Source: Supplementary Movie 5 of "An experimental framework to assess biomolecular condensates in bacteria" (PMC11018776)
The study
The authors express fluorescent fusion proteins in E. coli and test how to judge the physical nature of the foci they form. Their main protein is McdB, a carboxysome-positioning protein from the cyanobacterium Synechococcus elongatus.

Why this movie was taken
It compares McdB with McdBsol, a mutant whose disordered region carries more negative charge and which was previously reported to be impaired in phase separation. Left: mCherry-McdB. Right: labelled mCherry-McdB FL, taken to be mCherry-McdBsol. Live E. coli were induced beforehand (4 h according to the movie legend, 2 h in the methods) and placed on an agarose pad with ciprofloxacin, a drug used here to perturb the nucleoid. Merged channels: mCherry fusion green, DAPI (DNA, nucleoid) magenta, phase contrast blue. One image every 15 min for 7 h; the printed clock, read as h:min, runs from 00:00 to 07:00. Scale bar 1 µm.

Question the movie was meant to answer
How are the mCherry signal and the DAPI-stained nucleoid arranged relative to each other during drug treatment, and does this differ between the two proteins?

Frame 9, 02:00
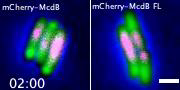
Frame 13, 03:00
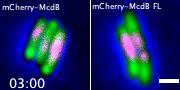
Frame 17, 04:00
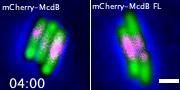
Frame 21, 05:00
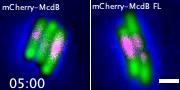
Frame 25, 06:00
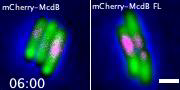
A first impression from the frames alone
The two ends of one McdBsol cell do not equalise over hours. Seen: one pole stays very bright while the opposite end stays much dimmer. DNA draws back from both ends, yet protein gains only in the margin next to the bright zone. Established: a freely diffusing protein crosses an E. coli cell in seconds or less, so a fully soluble pool should reach a similar level in any comparable DNA-free space well within one 15 min interval. Inference: either part of the presumed soluble mutant is retained, clustered or very slow at one pole, or the nucleoid nearly seals the cell, or the dim end holds too little DNA-free volume to look bright. This weakens the simple reading that McdBsol is just a fluid, excluded pool.

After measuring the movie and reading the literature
One cell's protein-rich end never evens out
In one bacterium (the only clearly single mutant cell in the movie), a supposedly dissolved protein stays concentrated at one end for seven hours while the DNA shrinks away from both ends; a loose clump held at that end would explain it, but this was not tested and the paper's own profiles already show such one-ended cells.

The decisive tests cannot be run here: no bleaching of McdBsol, no z-stack, no raw signal, no free-mCherry cell under this drug. What follows concerns one cell, the only clearly single McdBsol cell in the movie.

In it the protein stays piled at the lower end in all 29 frames. The upper end is 0.81 times as bright in the first frames and 0.65 times in the last. The path is not straight: in a wider profile the ratio starts at 0.70, rises to between 0.75 and 0.90 over two hours, then falls to 0.63-0.68. Meanwhile the DNA-free gap grows at both ends, from 7 to 12 px at the dim end and from 18 to 26 px at the bright one. From frame 9 the dim cap loses about 18% and the bright cap about 1%; the difference map shows gain only beside the bright zone, although a fixed window there is flat. The reader's observation holds, but it begins before frame 9.

Does it rule out a simple dissolved pool? Mixing takes minutes at most (inference), so a persistent difference is a stationary state, not slowness. Geometry is the serious rival. With equal concentrations and equal end widths the model gives 0.55-0.82 early, 0.68-0.93 midway and 0.77-0.97 late. Early and middle values fit; only the late one does not. A narrower end would rescue the model, yet the in-plane widths match. Tilt and focus remain open, and the neighbour's ratio also drifts down slightly.

Several results speak against a special retained pool. The neighbouring outline, with equal gaps, has equal ends. Two of four published McdBsol profiles have two bright ends. Most McdBsol molecules are fast. And two wild-type cells here are similarly one-ended, at 0.59-0.76, so the pattern does not separate mutant from parent.

The paper already plots it: two of four cells in Fig. S6d stay one-ended after the drug. The passages read speak of filling, not of unequal ends. The paper also reports McdBsol foci above a threshold, which fits a weak dense phase. IpaC-DnaK is a close precedent: mobile, one-ended, nucleoid-held, and filling DNA-free space after ciprofloxacin.

My reading, at about 50%, is a reversible one-ended McdBsol-rich phase bounded by DNA; geometry gets about 28% and an old-pole aggregate about 14%. It is a caution about calling the mutant simply fluid, not a new phenomenon.

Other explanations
1) Unequal DNA-free volume, nucleoid overlap, tilt and blur with equal concentration, about 28%. FOR: explains early and middle ratios, the early rise, and the equal-gap neighbour; the neighbour's weak drift and the wider bright edge allow some focus change. AGAINST: the late ratio needs a dim end narrower or tilted in z; in-plane width is equal.
2) Old-pole aggregate, inclusion body or chaperone-held pool, about 14%. FOR: one-ended polar aggregates are common. AGAINST: the bright zone extends into vacated space, and most molecules are mobile by tracking. Untested here: no chaperone marker.
3) Another excluder, such as glycogen, at the dim end, about 4%. AGAINST: there the depleted pole is the one farthest from the nucleoid; here it is the nearer one.
4) Nucleoid seals the cell, or diffusion is too slow, about 4%. AGAINST: with D of 0.03-0.4 µm²/s (read off Fig. 5d) a cell length takes roughly 10 s to 2-3 min; IpaC/DnaK exchanges between poles despite the nucleoid.
DAPI fading in a saturated display may exaggerate DNA shrinkage; Fig. S6d, normalised to each maximum, also shows the DNA withdrawing.

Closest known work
Nearest, PMC5966378 (opened by passages): IpaC-DnaK forms dynamic, mainly unipolar complexes held by nucleoid occlusion, exchanging between poles by FRAP; ciprofloxacin creates DNA-free areas that IpaC fills. Same: one-ended pool, same drug, filling. Differs: chaperone complexes, FRAP done, and IpaC spreads through the cytoplasm, whereas here the far end dims. What is left as new: only that one McdBsol cell, in a mutant described as solubilised, behaves this way and its far end dims.
PMC10554743 (opened): McdB IDR charge mutant, more soluble in E. coli; no nucleoid drug or end comparison in the passages read.
PMC11055878 (opened): poles differ in protein abundance and mobility, old pole slower; no McdB.
PMC12706056 (opened): glycogen excludes proteins from one pole; opposite geometry.
PMC3636022 and PMC4123723 (abstract openings only): nucleoid occlusion drives aggregates to poles, one or both depending on addition rate.

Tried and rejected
Saturation: 0-8 clipped pixels. Drift: 0.3 px or less. Narrower dim end in plane: widths equal. Blur growing at the dim end: its edge width is steady (4.75-5.25 px), though the bright end's rises, so focus change is not fully excluded. Uniform bleaching alone: both neighbour ends fall by about a tenth, this cell's dim cap by 18% and its bright cap by 1%. Wrong strain: Fig. S6c labels the same field McdBsol. The first simulation used nominal gaps and made the free pool look too easy to reject; matching the measured gaps widened its range. A first rerun returned nothing. Zone-gain test at the bright margin in a fixed window: no gain found.

